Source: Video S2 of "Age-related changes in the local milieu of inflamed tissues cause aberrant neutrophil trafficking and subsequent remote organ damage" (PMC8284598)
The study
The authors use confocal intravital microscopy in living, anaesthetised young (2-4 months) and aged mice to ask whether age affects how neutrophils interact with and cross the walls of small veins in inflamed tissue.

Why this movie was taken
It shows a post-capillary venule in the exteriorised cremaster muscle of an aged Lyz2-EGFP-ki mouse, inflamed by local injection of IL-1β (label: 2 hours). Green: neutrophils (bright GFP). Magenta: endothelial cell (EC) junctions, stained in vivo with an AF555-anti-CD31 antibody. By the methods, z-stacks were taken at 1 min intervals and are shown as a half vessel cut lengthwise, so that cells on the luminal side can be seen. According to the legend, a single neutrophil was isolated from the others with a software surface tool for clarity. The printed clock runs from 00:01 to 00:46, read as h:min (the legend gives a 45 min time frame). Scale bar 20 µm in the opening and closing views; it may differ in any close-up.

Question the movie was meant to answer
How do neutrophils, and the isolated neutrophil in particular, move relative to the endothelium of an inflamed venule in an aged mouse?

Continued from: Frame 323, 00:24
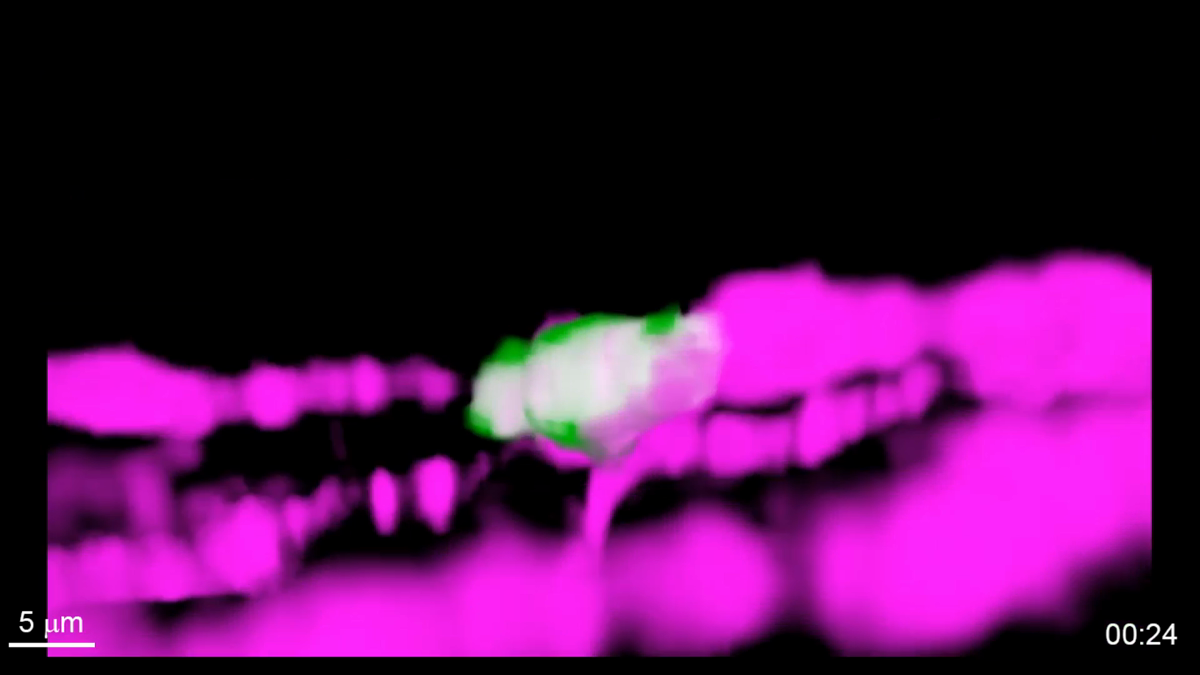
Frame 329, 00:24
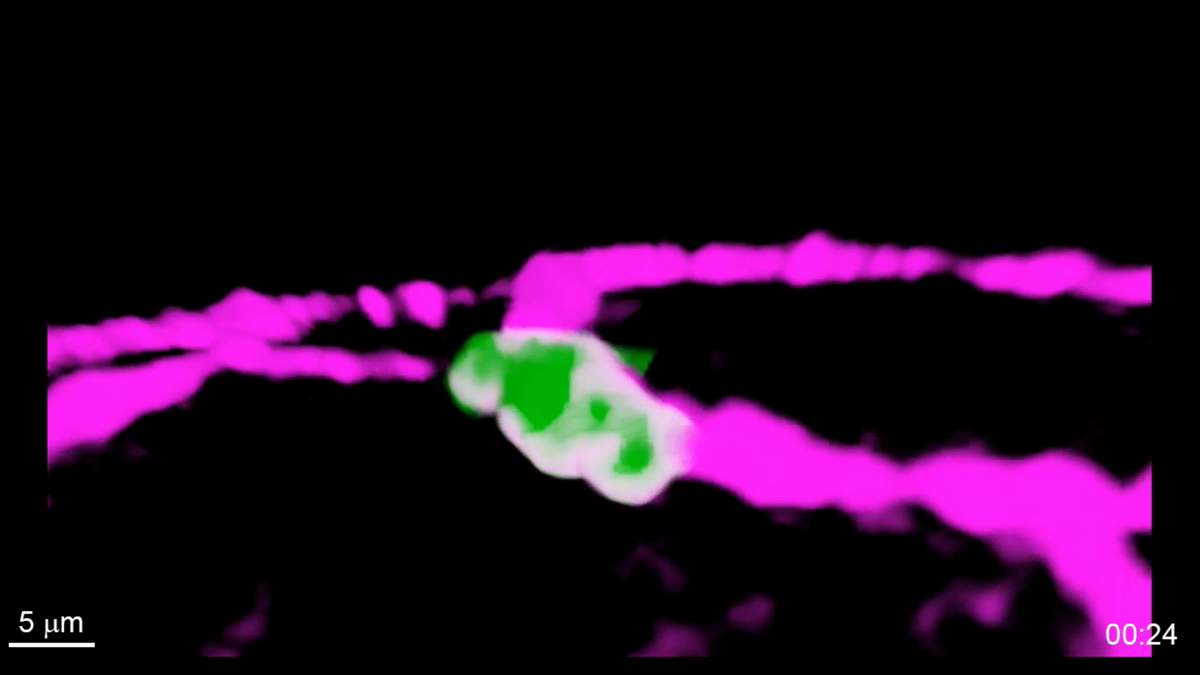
The neutrophil is at the same instant, 00:24, so there is no new outward or return step, but its opposite face can now be judged. The endothelial borders that lay below the cell in the near edge-on view now lie above it, so the view has swung past edge-on, probably to the tissue-facing side, since the sequence began from the lumen.

On this face the neutrophil shows bare GFP in a patch about 4-5 µm across, a smaller one about 2 µm across and part of the side lobe, framed by a nearly continuous CD31-overlapping rim. That supports a cell lodged in the junction with some of its body already beneath the endothelium. A small GFP tip still shows beyond the rim, probably part of the luminal side. The rim could be endothelial membrane gripping the cell, but depth blur or the neutrophil's own CD31 could contribute, so patch size does not measure how much has crossed.

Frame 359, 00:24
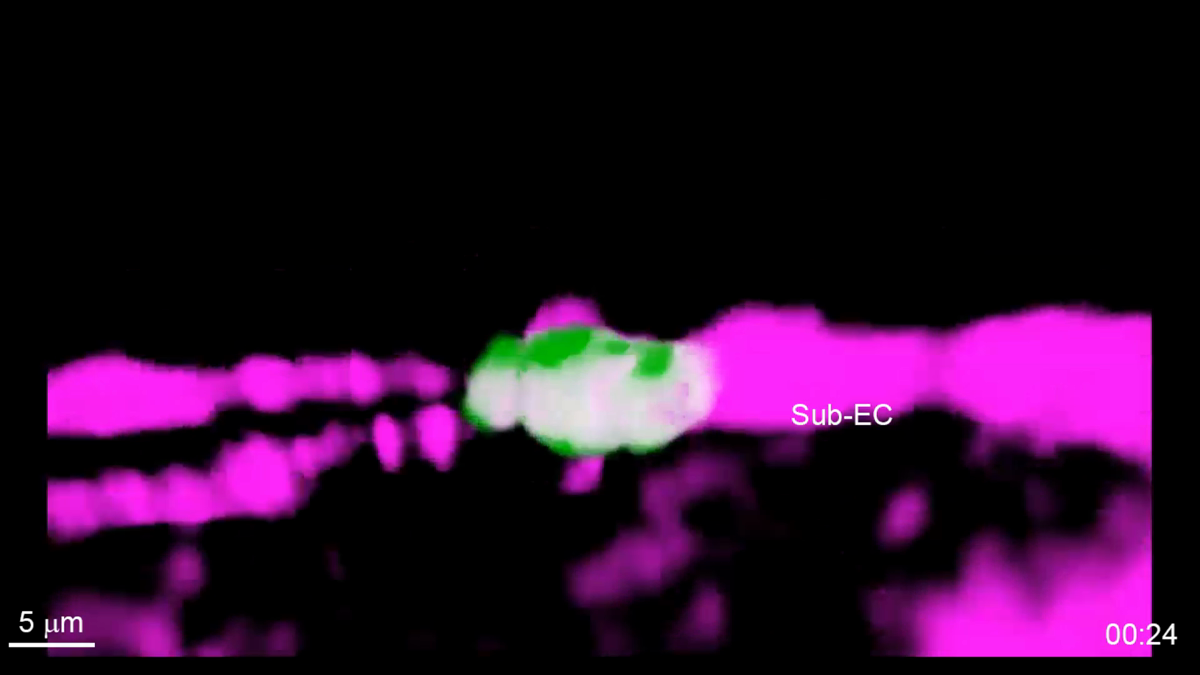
The neutrophil is still at the same instant, 00:24, so it takes no further outward or return step. The authors add the label Sub-EC, meaning that part of the cell has reached the space beneath the endothelium. That agrees with the earlier reading that the face with the bare GFP patches points away from the lumen, but the label stays on screen as the view turns, so it names the stage and does not by itself identify a face.

As the view swings back to nearly edge-on, the larger and smaller patches compress into a strip along one edge of the cell, which is therefore probably the sub-endothelial edge. The opposite edge, probably luminal, shows only slivers of bare GFP. In profile the neutrophil is about 15 µm long and 7-8 µm deep, and lies almost level with the CD31-marked wall. That fits a cell lodged across the junction rather than one free in the tissue. The CD31 band is itself about 7 µm deep, far thicker than a real junction, so depth blur prevents measuring how much of the cell lies on each side.

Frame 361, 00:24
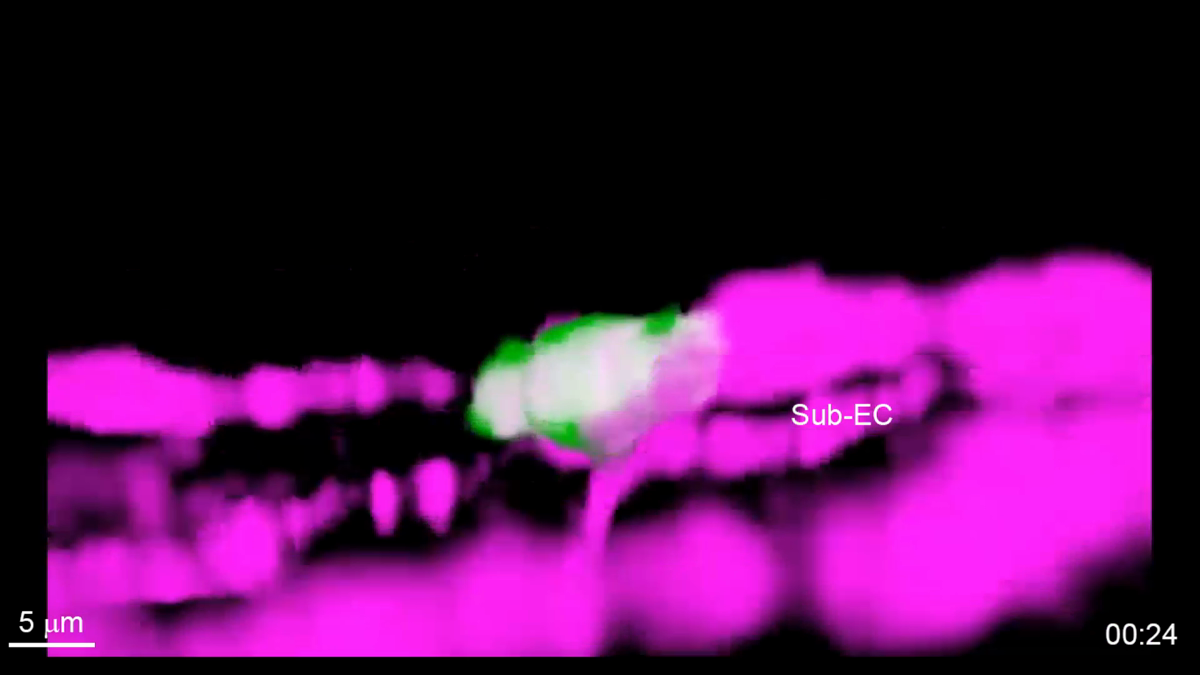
The neutrophil is still at the same instant, 00:24, lodged in the endothelial junction, so it takes no further outward or return step. The view tilts past edge-on, probably back toward the lumen. The bare GFP patches assigned to the sub-endothelial face shrink to a thin, broken strip along the far edge, while a luminal patch about 3 µm long opens along the near edge. This trade-off supports the cell having exposed surface on both faces of the wall.

The tilt also separates CD31-marked borders running to either side of the cell and shows a thin one reaching its near edge, which fits its position at a multicellular corner. One end of the neutrophil is more heavily overlaid with CD31, perhaps because endothelial membrane wraps it there, although border signal lying in front would look the same.

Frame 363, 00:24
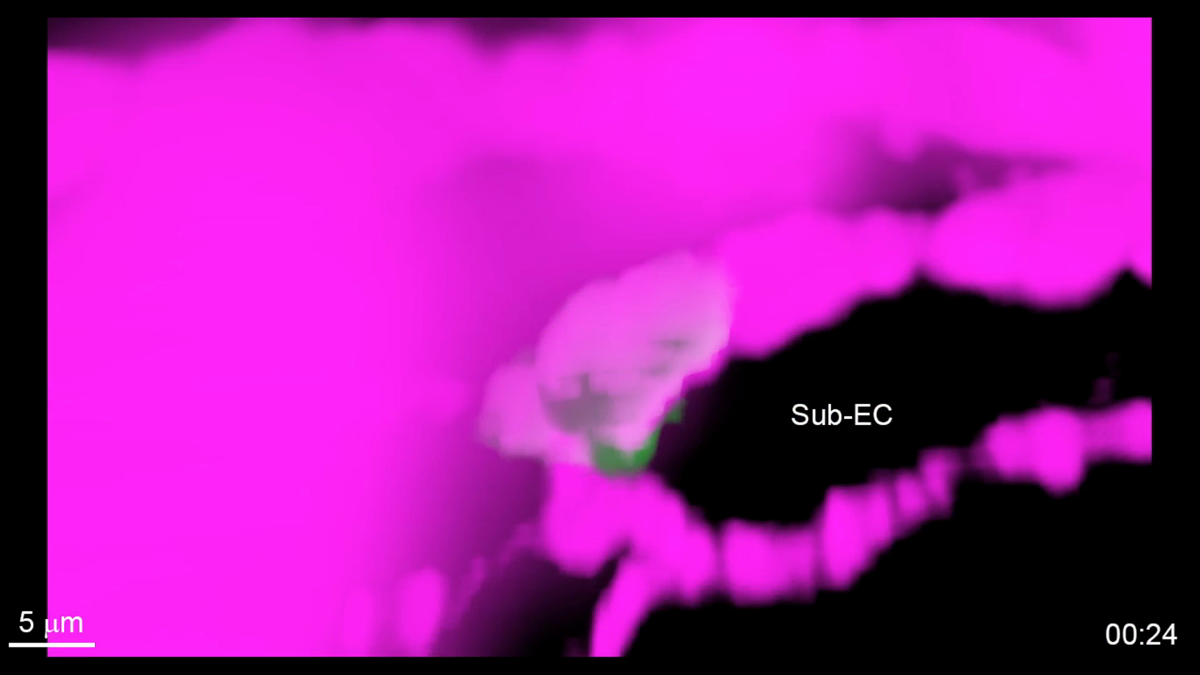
The neutrophil is still at the same instant, 00:24, lodged at the endothelial corner, so it takes no further outward or return step. The view has swung on to what is probably the oblique luminal side: the broad CD31 sheet again lies in front of the cell, much as it did at 00:23. The neutrophil's paler look therefore comes from vessel wall in front of it, not from endothelium closing over it.

Bare GFP still shows as a tip about 3-4 µm wide just beyond the sheet, probably the smooth luminal body, which supports a cell still spanning the junction. A second, dimmer patch seen through the sheet is separate from the tip and is probably the bare part of the upper lobe. The CD31-marked borders run up to the cell and outline a neighbouring endothelial cell, whose unlabelled body makes the dark area under the Sub-EC label. The label therefore names the stage the cell has reached, not the face being viewed.

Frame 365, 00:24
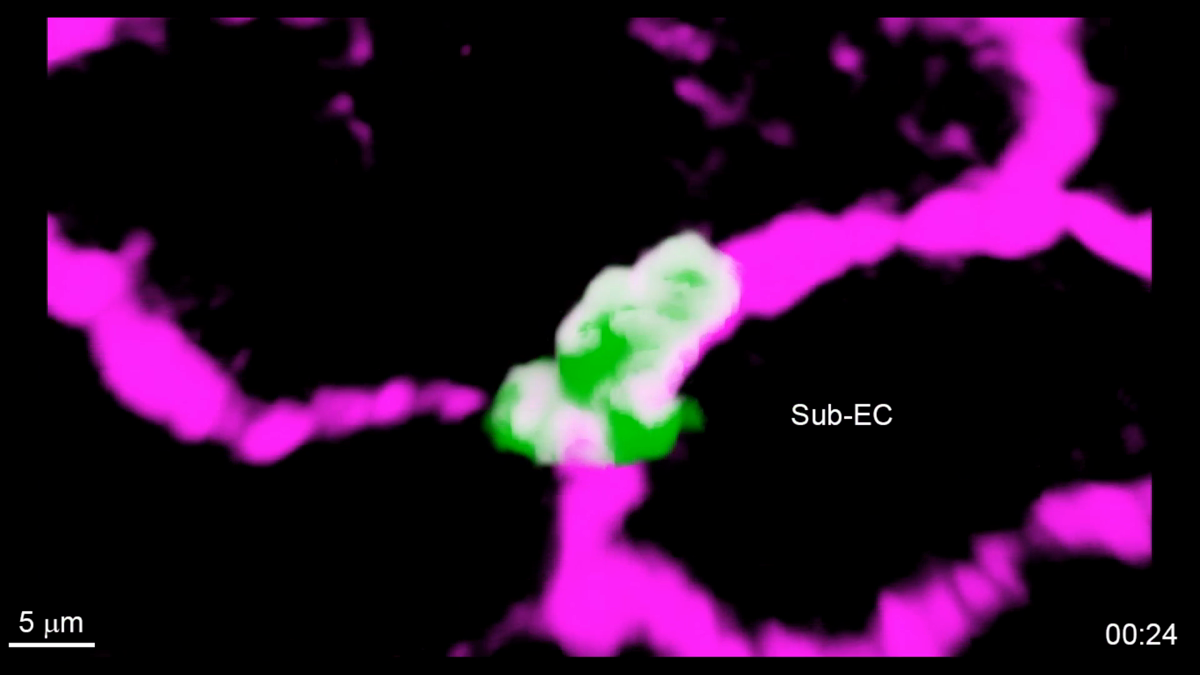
The neutrophil is still at the same instant, 00:24, lodged at the endothelial corner, so it takes no further outward or return step. The view has turned until the cell is seen nearly face-on, probably from the lumen. Its GFP brightens only because the vessel wall in front has moved out of the way.

Three CD31-marked borders now clearly converge on the neutrophil, confirming that it occupies a multicellular corner. Its upper lobe lies along one border and its side lobe meets the thin, tapering one. The pointed lower lobe, probably the smooth luminal body, projects over the unlabelled body of an adjacent endothelial cell. With bare GFP already seen on the sub-endothelial face, this supports a cell straddling the junction.

A CD31-overlapping strip separates the luminal body from the bare GFP of the upper lobe. That strip could be endothelial membrane across the cell, where it passes through the junction, or the neutrophil's own CD31.

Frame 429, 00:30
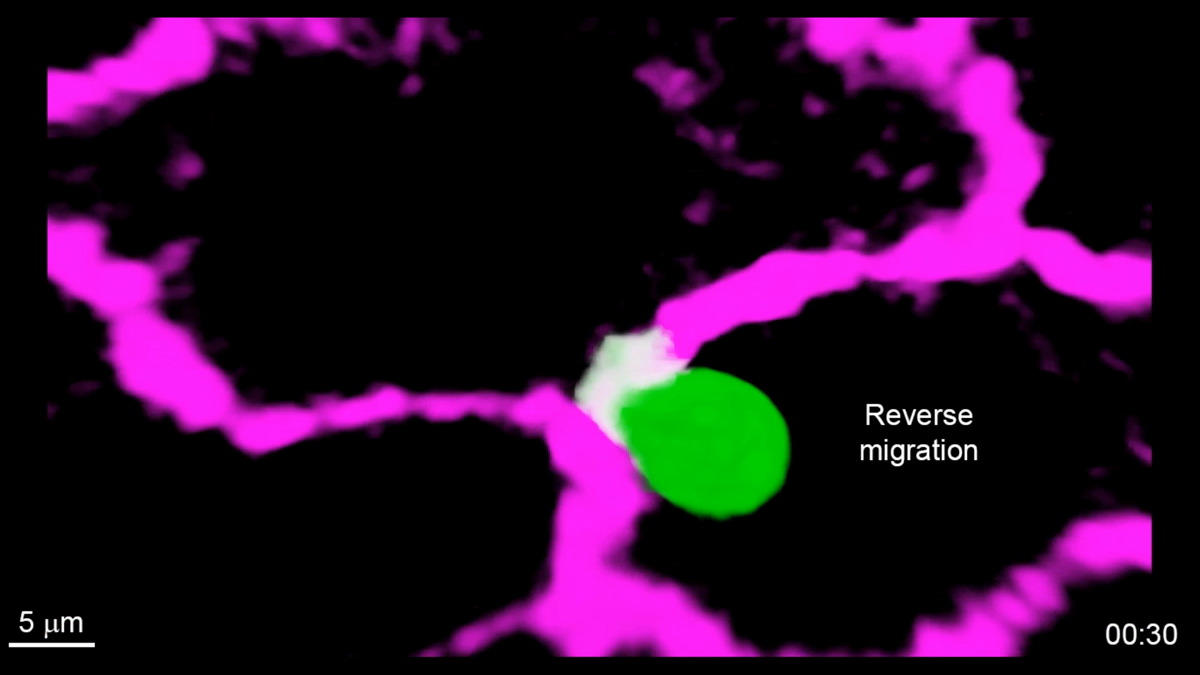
The neutrophil reverses: it draws its body back out of the endothelial corner instead of completing its exit, and the authors label this reverse migration. The tapered side lobe shortens first as a smooth body about 6 µm across bulges out over the neighbouring endothelial cell. That body then jumps to about 8 µm as the upper lobe shrinks and the last of the side lobe disappears, all while the clock holds at 00:24, and it exceeds 9 µm by 00:26. With stacks a minute apart, most of the return takes about six minutes. This exchange fits cell volume passing back through the junction, probably by actomyosin contraction of the embedded part. From other work, losing junction-held CXCL2 or its anchor ACKR1 makes neutrophils abort crossing (PMC6303217), but neither is visible here. The luminal direction rests partly on the authors' label, since this face-on view compresses depth.

At 00:26 a thin CD31-overlapping strand ending in a small GFP knob still reaches along the upper border; by 00:27 it has gone, either pulled in, left behind or lost to the software outline. A break of about 2 µm left in the thin border by the side lobe has filled by 00:25, suggesting local closure. Return is incomplete at 00:30: a CD31-overlapping stalk still tethers the neutrophil, longer than at 00:27.

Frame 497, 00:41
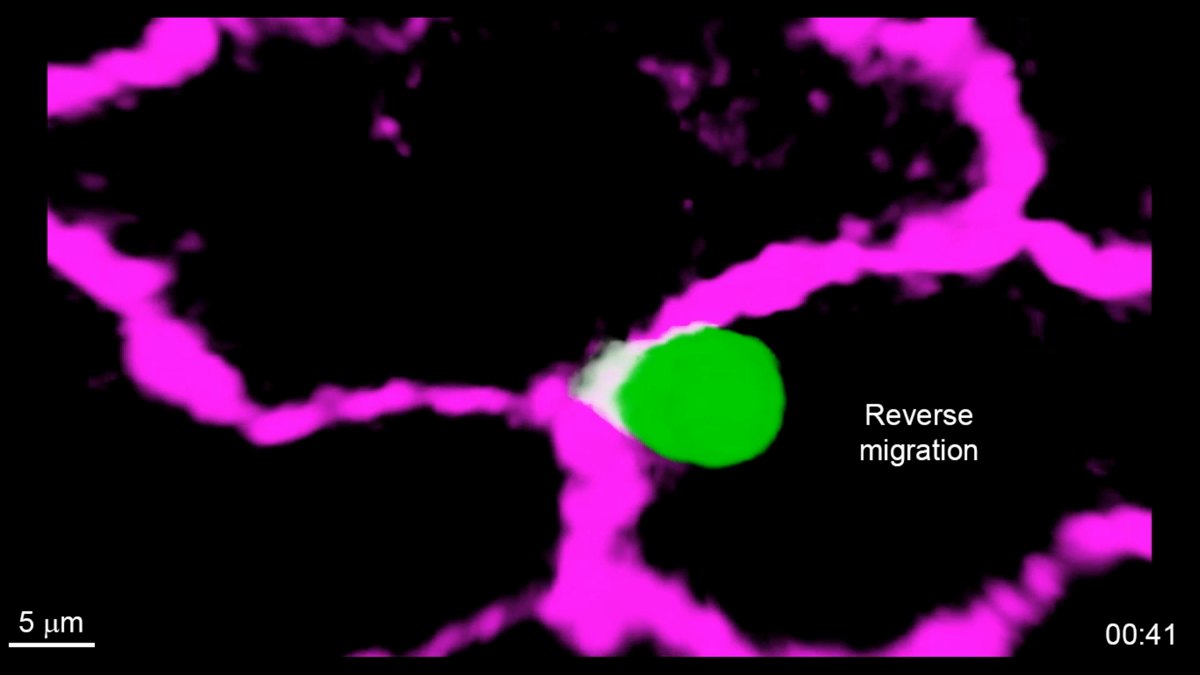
The neutrophil does not slide straight back out of the junction: it re-enters twice and withdraws twice while staying tethered to the endothelial corner. From 00:33 a broad lobe re-extends along the upper border as the smooth luminal body shrinks from about 9 to 7 µm. During 00:35 the lobe collapses and the body swells back to about 9 µm. The exchange repeats more weakly, with a lobe at 00:39, when the body dips to about 8 µm, and withdrawal by 00:40. This reciprocity fits volume being pumped through the pore, probably by actin-driven extension alternating with actomyosin contraction, though the face-on view cannot show how deep each lobe goes.

A 2 µm bud on the luminal side at 00:31-00:32, seen in a single stack, may be a brief attempt to lead away from the junction. Re-entry runs along the upper border, while the thin border shows no new break, so the way in along the upper border stays usable after the side junction has closed. At 00:41 CD31 again lines the upper border nearly to the cell, whose short stalk still holds it at the corner.

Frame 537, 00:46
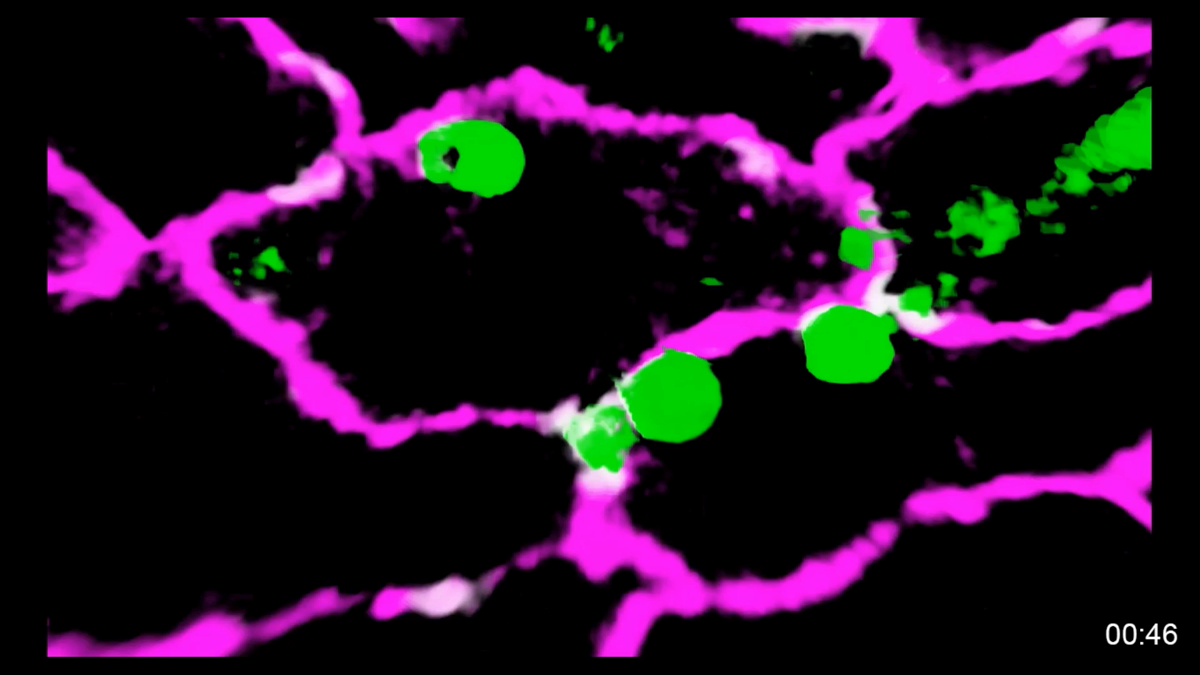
The neutrophil ends mainly on the luminal side, but whether it has fully let go of the corner is uncertain. At 00:42 a CD31-overlapping stalk still reaches toward the corner. In the next stack, at 00:43, the stalk is gone, leaving a body about 8 µm across, with a thin rim beside the upper border and a straight edge facing the corner. The cell's visible footprint falls by nearly a quarter in that single step. A straight, speckled edge and sudden loss of area suggest a software cut as much as a withdrawn tether. The authors still label this reverse migration. The cell has not been seen to crawl away or re-enter flow. The image is then held from 00:43 to 00:46, so it says nothing about later arrest.

With the other leukocytes restored, a textured GFP-positive body overlapping CD31 occupies the corner and abuts that straight edge. It may be a second neutrophil using the same site, with part of the tether assigned to it. The CD31 of the upper border does not visibly rejoin the corner stump, so closure of the entry site is not shown either.

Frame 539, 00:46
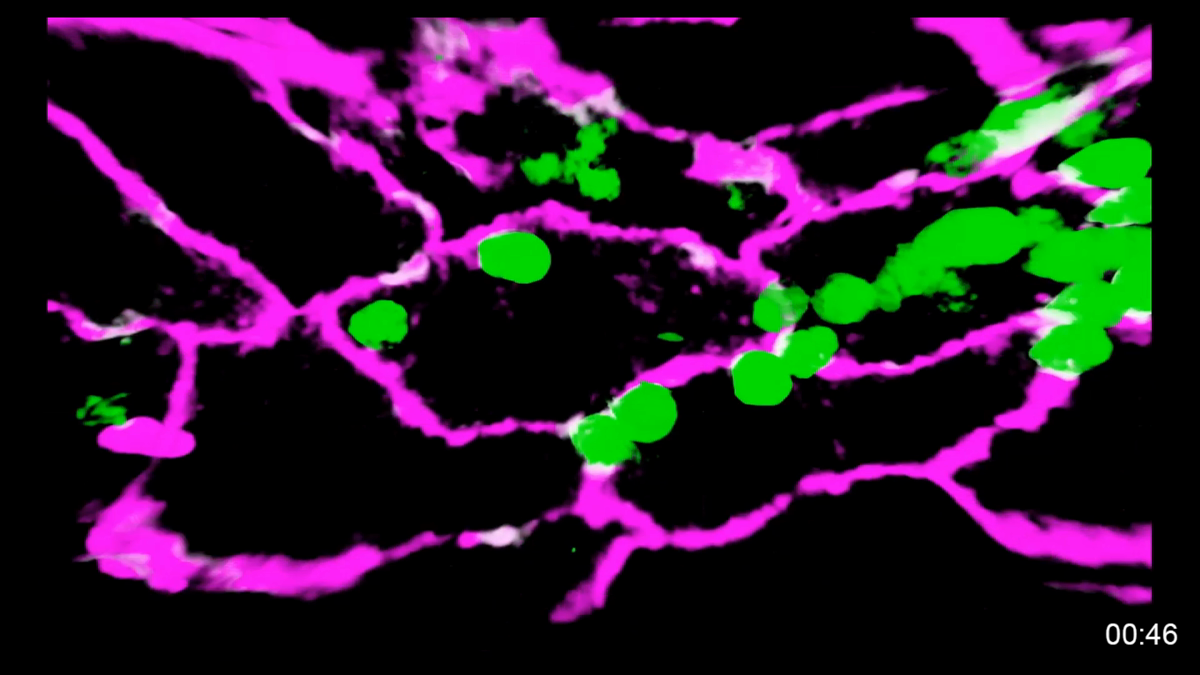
The neutrophils and endothelium are still at the same instant, 00:46, so there is no new crawling, detachment or re-entry into flow. As the view widens, other neutrophils fill in from fragments to smooth, rounded bodies where they lie, and the hole in one neutrophil on the upper border closes. This is GFP display being restored, not cells arriving or spreading.

The GFP-positive body at the corner also becomes smooth and nearly as large as the isolated neutrophil, so its earlier texture was partly display fading. Its size favours a second neutrophil over a leftover tether, although a software split of one cell remains possible. If it is a second cell, the corner may be a shared exit site; in other work, neutrophils that adhere first prime hotspots for later ones (PMC10407253).

Paired neutrophils also occupy the next junction, and a dense cluster lies further along the venule, away from the obvious side branch. One cell's return therefore happened among continuing adhesion, and says nothing about how often others reverse.

